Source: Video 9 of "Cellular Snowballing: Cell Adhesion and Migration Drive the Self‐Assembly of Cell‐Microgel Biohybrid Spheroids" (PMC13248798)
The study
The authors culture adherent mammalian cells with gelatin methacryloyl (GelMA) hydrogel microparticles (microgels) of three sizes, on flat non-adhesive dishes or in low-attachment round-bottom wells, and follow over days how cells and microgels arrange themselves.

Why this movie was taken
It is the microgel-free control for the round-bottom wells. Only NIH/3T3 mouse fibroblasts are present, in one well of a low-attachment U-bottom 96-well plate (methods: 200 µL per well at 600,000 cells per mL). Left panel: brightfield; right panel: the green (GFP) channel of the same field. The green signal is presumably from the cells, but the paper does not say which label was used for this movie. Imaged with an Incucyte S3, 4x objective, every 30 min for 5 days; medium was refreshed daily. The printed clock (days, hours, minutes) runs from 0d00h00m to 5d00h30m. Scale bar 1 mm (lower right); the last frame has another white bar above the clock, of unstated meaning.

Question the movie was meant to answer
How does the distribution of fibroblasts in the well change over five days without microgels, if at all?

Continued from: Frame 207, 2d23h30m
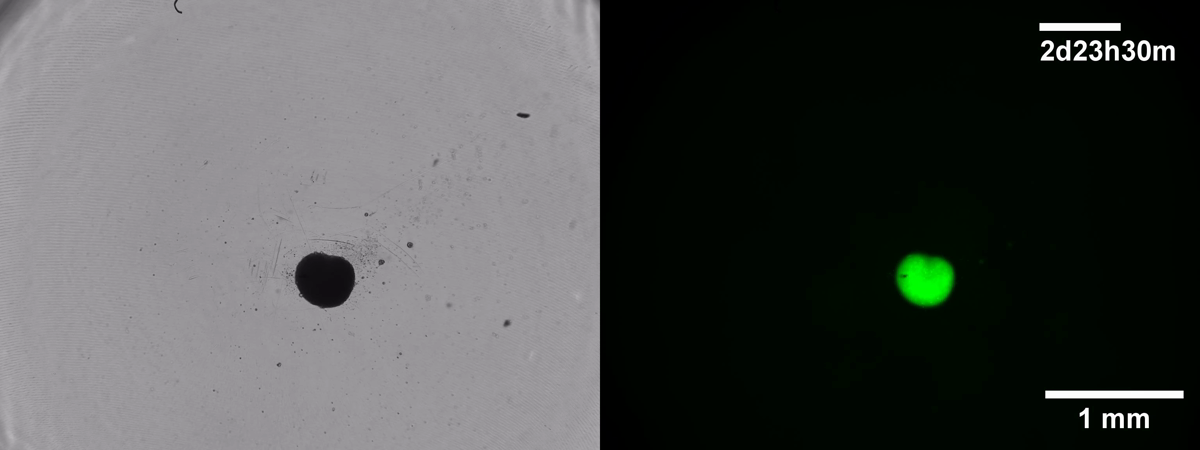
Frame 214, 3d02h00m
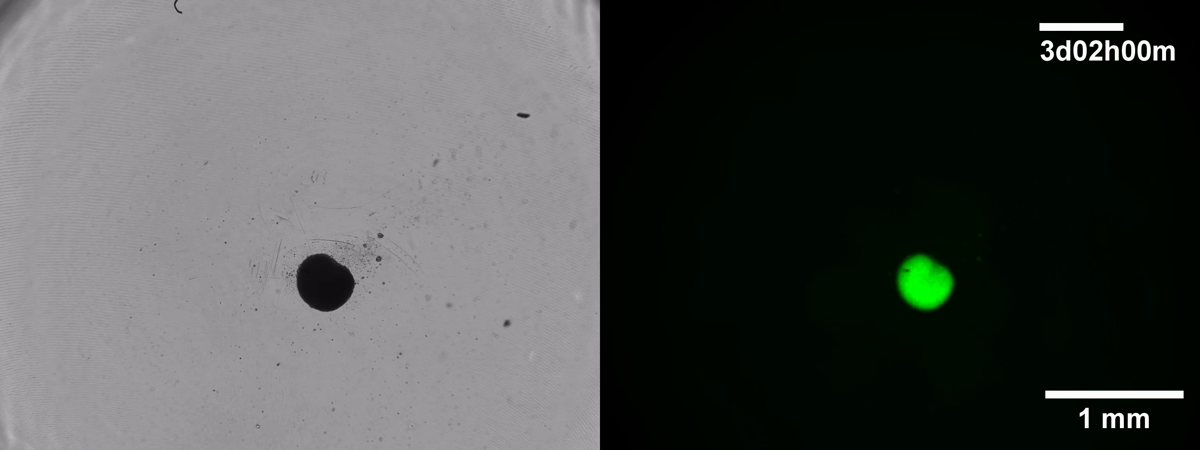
The fibroblast spheroid turns as one solid body while hardly changing shape. Its notch and the dark side spot swing clockwise together by roughly 20°, beginning after 3d00h30 and still creeping at 3d02h00. Because the two landmarks keep their spacing, this is rigid rotation rather than cell flow, which shows that the cells are tightly coupled and grip the well only weakly. The spot's co-rotation also confirms that it belongs to the tissue or is attached to it. A medium change could have nudged the body, but specks on the open floor are not disturbed as they were at 1d00h30, so the cause stays open.

Shrinkage continues underneath the turn: the projected area falls by about 3% in these two and a half hours, close to the pace of the previous day. The signal stops fading.

The farther loose body moves about 0.2 mm, nearing the nearer one, which barely shifts. Its speed, about 1.5 µm per minute, has not dropped, so it is not yet slowed by the shallow floor. Neither body docks, so adhesion is not yet tested.

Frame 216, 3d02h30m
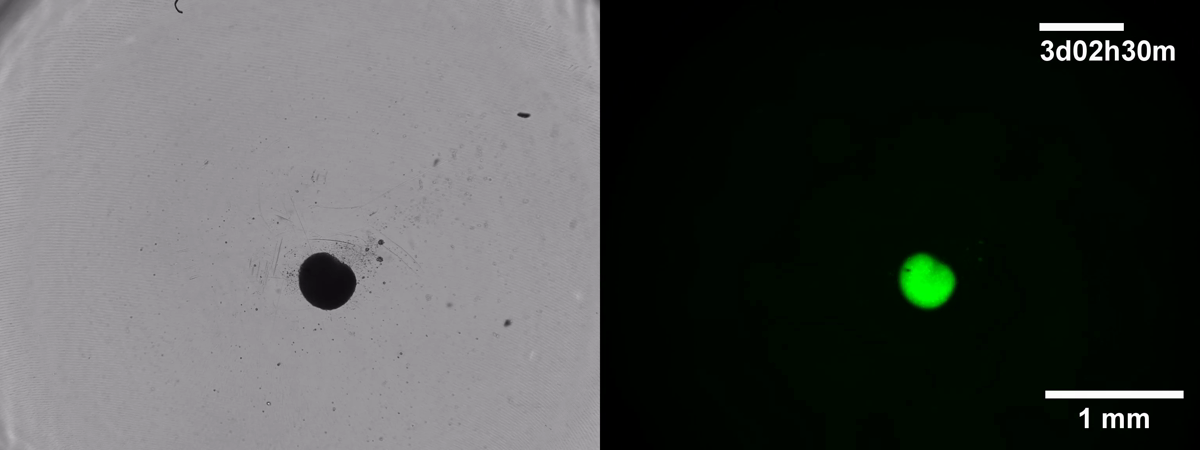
The fibroblast spheroid is mechanically steady: its outline stays near 0.40 mm, and the notch and dark side spot keep their places, so the earlier rotation has paused and no remodelling is measurable in 30 min. The whole body shifts only about 15 µm, roughly undoing its shift in the preceding half hour, while marks on the plastic stay still. That small wobble again suggests weak grip on the well, but it is too slight to separate gravity or fluid motion from cell-driven movement.

The clearer change is among the stragglers. The farther, faintly labelled body moves about 50 µm toward the nearer one, narrowing their separation from roughly 0.17 to 0.12 mm, while the nearer one hardly moves. At about 1.8 µm per minute, the farther body keeps its pace although the nearer one is nearly still, so local attachment of the nearer body is possible. Slow sliding and crawling both remain possible, and without contact adhesion is still untested.

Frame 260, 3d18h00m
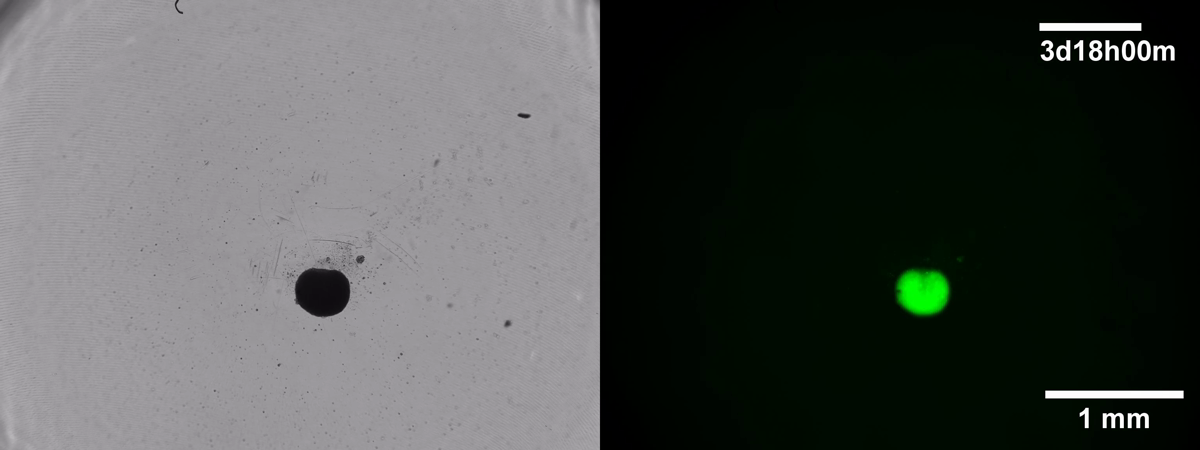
The fibroblasts still adhere and merge on day 3, as the two stragglers show. They meet by 3d05h00 as one elongated body and by 3d08h00 have rounded into a single compact clump. Cell adhesion and cortical tension probably drive this, so cells in at least these small clumps remain mechanically active. The merged clump comes within roughly 50 µm of the spheroid at 3d12h30, but the gap then reopens to about 0.13 mm, partly because the spheroid slides away. No firm bond formed, so they probably never truly touched.

The spheroid rocks as a unit: it jumps clockwise by nearly 20° around 3d04h30, drifts back counterclockwise by about 30° up to 3d12h30, then turns a further 20° in one step by 3d16h30. Notch and dark spot move together, but the spot nears the rim and the cleft looks deeper, suggesting that the body also rolls out of plane, so the cleft need not be reopening.

Shrinkage goes on through these turns: projected area falls by about 13%, most of it before the abrupt turn, so rolling alone does not explain it. The signal no longer fades and even brightens slightly, which argues against steady bleaching, while specks on the open floor roughly double.

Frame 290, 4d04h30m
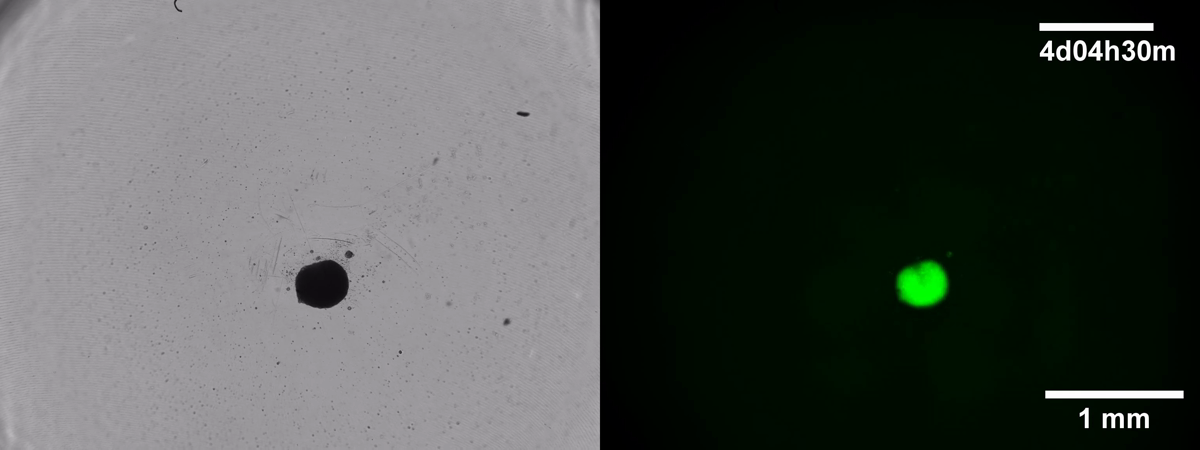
The fibroblast spheroid still shrinks, but more slowly: its outline is near 0.39 × 0.36 mm and its projected area falls by about 6% in over 10 hours, roughly half the hourly rate of the day before. Packing, cell shrinkage and cell loss remain possible. Its cells stay coupled: notch and dark spot first swing slightly clockwise, then turn back by roughly 30°, almost all of it between 3d23h00 and 4d00h00, and largely hold. The notch persists, so its last surface indentation resists tension, perhaps because secreted matrix stiffens the tissue.

A few loose bits beside the spheroid shift with the turn, but specks across the open floor keep their places, unlike at 1d00h30. Turns of similar size also came at 3d04h30 and 3d16h30, so there is no daily rhythm to implicate a medium change; uneven cell traction, debris snags or small fluid motions remain possible. Specks on the floor keep accumulating.

The small merged clump approaches within about 50 µm by 3d21h30, is back near 0.15 mm at 4d01h00, then returns to about 0.08 mm. Without sustained contact, its failure to dock does not show that the cells have lost adhesion.

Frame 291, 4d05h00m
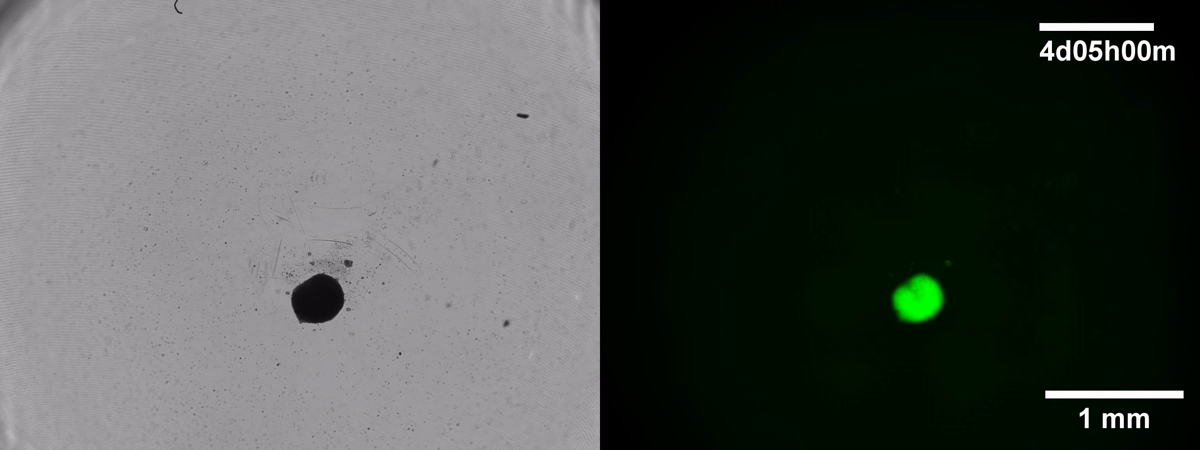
The fibroblast spheroid slides about 0.1 mm across the well floor and turns as one body, without measurable remodelling. Its notch and side indentation both swing counterclockwise by roughly 15-20° while the outline stays near 0.38 × 0.35 mm, so cell-cell and matrix links still hold the tissue rigid, whereas its grip on the plastic remains weak. Marks on the plastic move far less, ruling out stage drift.

The slide uncovers a patch of fine specks where the spheroid's edge had rested. The same patch was visible on that part of the floor on day 3, before the spheroid moved over it, so it is re-exposed debris rather than cells shed in this step; where it first came from is not shown.

The small merged clump follows by only about half that distance, so the gap widens slightly and it is not towed by a firm bond. Fluid or plate motion, or release of a weak hold, could have set the spheroid moving.

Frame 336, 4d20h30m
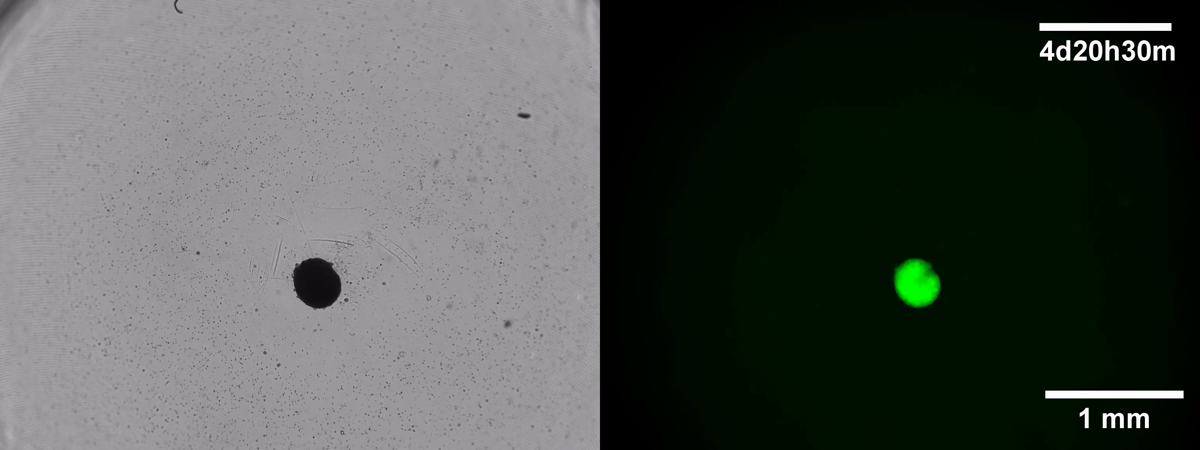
The fibroblast spheroid apparently captures its last nearby straggler. The small merged clump hovers just off the surface beside the notch by 4d12h30, overlaps the rim briefly at 4d16h00, is joined to it by 4d17h00 and has no separate outline at 4d20h30. Once joined it shifts clockwise with the notch and flattens into the rim, which favours adhesion, probably through cadherins and secreted fibronectin, although it could have slipped beneath the body. If captured, its earlier failure to dock reflected lack of sustained contact rather than lost adhesion.

The spheroid first turns counterclockwise by another 20° up to 4d10h00, then clockwise by about 100° in two bursts, before 4d13h30 and between 4d16h00 and 4d17h30, and slides back about 0.1 mm. Debris snags, fluid motion or uneven cell traction remain possible causes. The body ends near 0.37 × 0.35 mm with its notch in place: its shape is stable, yet its area falls another 7%, so slow shrinkage continues.

Specks on the floor multiply before focus sharpens around 4d15h, so their rise is real; the small knobs at the edge appear with that sharpening and may simply be better resolved.

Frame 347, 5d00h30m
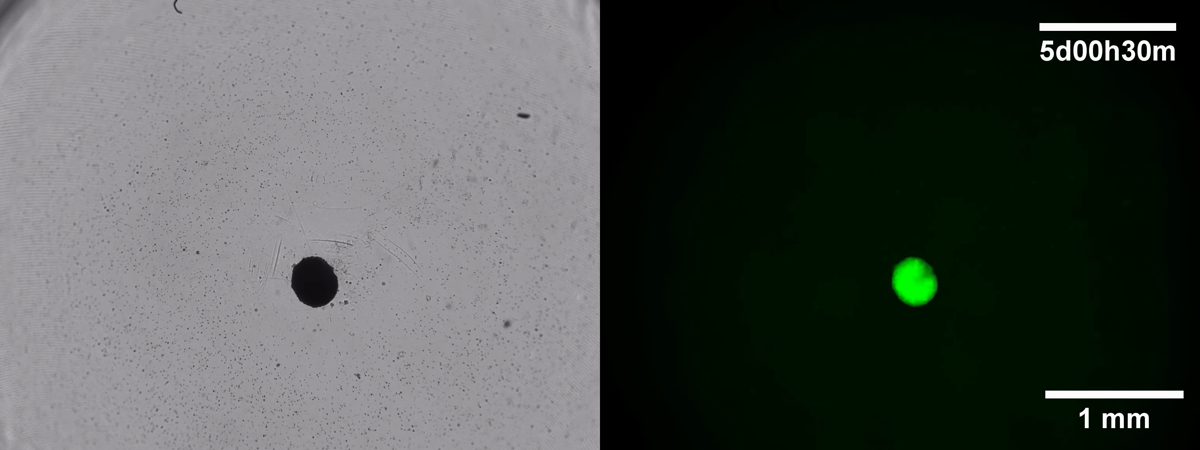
The fibroblast spheroid is nearly stable over these last four hours: it stays near 0.37 × 0.34 mm, creeps only about 20 µm, and turns by no more than about 10°. The small clump that disappeared at its rim has not re-emerged, which modestly favours capture over hiding underneath. Small knobs remain at the edge and specks shift nearby, so minor shedding is possible.

Without microgels, the fibroblasts have thus gone from scattered chains to one compact body, first through sliding and collision, then probably through adhesion and actomyosin-driven rounding. The persistent notch shows that rounding is nearly complete but has stalled.

A roughly spherical body this size holds about 0.02-0.03 mm³, perhaps 10,000-25,000 cells at 1-2 pL each. That is far below the nominal 120,000, but similar to the 10,000-20,000 cells that the opening field could hold in one layer. The gap from nominal therefore mostly predates assembly or lies outside the field, and final size alone does not show that cells died. Packing, cell shrinkage, death and removal with medium all remain possible reasons for the later shrinkage. Persistent signal does not establish that the core is alive.

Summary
NIH/3T3 fibroblasts denied a footing on plastic use one another as their substrate, helped by a curved well that delivers clumps to its bottom. At 0d00h00m they lie as scattered round cells and lacy chains. Within an hour they draw into cohesive islands, too fast to need proliferation, probably through integrin-fibronectin and cadherin links under actomyosin tension. Until about 0d07h, whole clumps slide inward at up to roughly 30 µm per minute, too fast for crawling, and dock at the centre. One branched tissue exists by 0d04h30m.

Contact comes quickly, while fusion and rounding take hours to days. Seams fill, the outline is smooth by 1d01h00m, and the heart-shaped body of 1d16h30m becomes nearly round by day 3. Adhesion and cortical tension probably act together like surface tension. The body shrinks to about 0.37 × 0.34 mm, ever more slowly but still by about 0.5% of its area per hour on the last day, while turning and sliding as a coherent, poorly anchored spheroid. Its turns keep no daily rhythm.

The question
Yes, the distribution changes greatly. Without microgels, fibroblasts spread across the well gather into one compact spheroid near its bottom. The movie answers this clearly for this well: dispersed cells at 0d00h00m, converging clumps at 0d03h30m, one notched body at 1d16h30m, a near-round spheroid at 3d02h30m and slow shrinkage without new shape by 5d00h30m. Most redistribution happens on day 0; later days mainly bring rounding and shrinkage. The companion movies frame this: with medium microgels the cells end in a construct about 2 mm wide, and a packed layer of microgels without cells shifts only slightly while settling, then stays put for five days.

The answer is partial for mechanism and cell fate. One well without height, viability or molecular markers cannot separate compaction from cell loss.

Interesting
1. The spheroid's footprint falls by nearly 60% between 1d16h30m and 5d00h30m, the signal fades through day 2 and then steadies, and fine specks on the open floor multiply several-fold from day 2, before any change of focus. Specks also rise in the companion movie with cells and microgels but not on the small bare area of the cell-free one, so they probably come from cells. Cell loss is therefore plausible, but packing and cell shrinkage could suffice: final volume fits about as many cells as the opening field could hold, and skin myofibroblast spheroids showed little apoptosis (PMC5511858). Test: DNA counts of spheroid and removed medium, caspase and viability staining, and sections.

2. The cleft remains on day 3 and only a faint notch is left by the end. Secreted matrix may stiffen the tissue and arrest fusion; elsewhere, mesenchymal spheroids fused more slowly than epithelial ones despite higher surface tension, perhaps through matrix remodelling (PMC7387529). Moderately unsure, since the notch could be damage or unequal lobes. Test: image fibronectin and collagen, then disrupt matrix assembly or inhibit myosin.

3. Clumps wait nearby for hours but merge after contact, suggesting that delivery, rather than adhesion, limits late capture. Fairly confident on day 0, and the last straggler, which turned with the spheroid as it merged, fits too. Test: bring labelled clumps into contact at set times, with or without N-cadherin blockade, and compare sliding with fixed clumps.

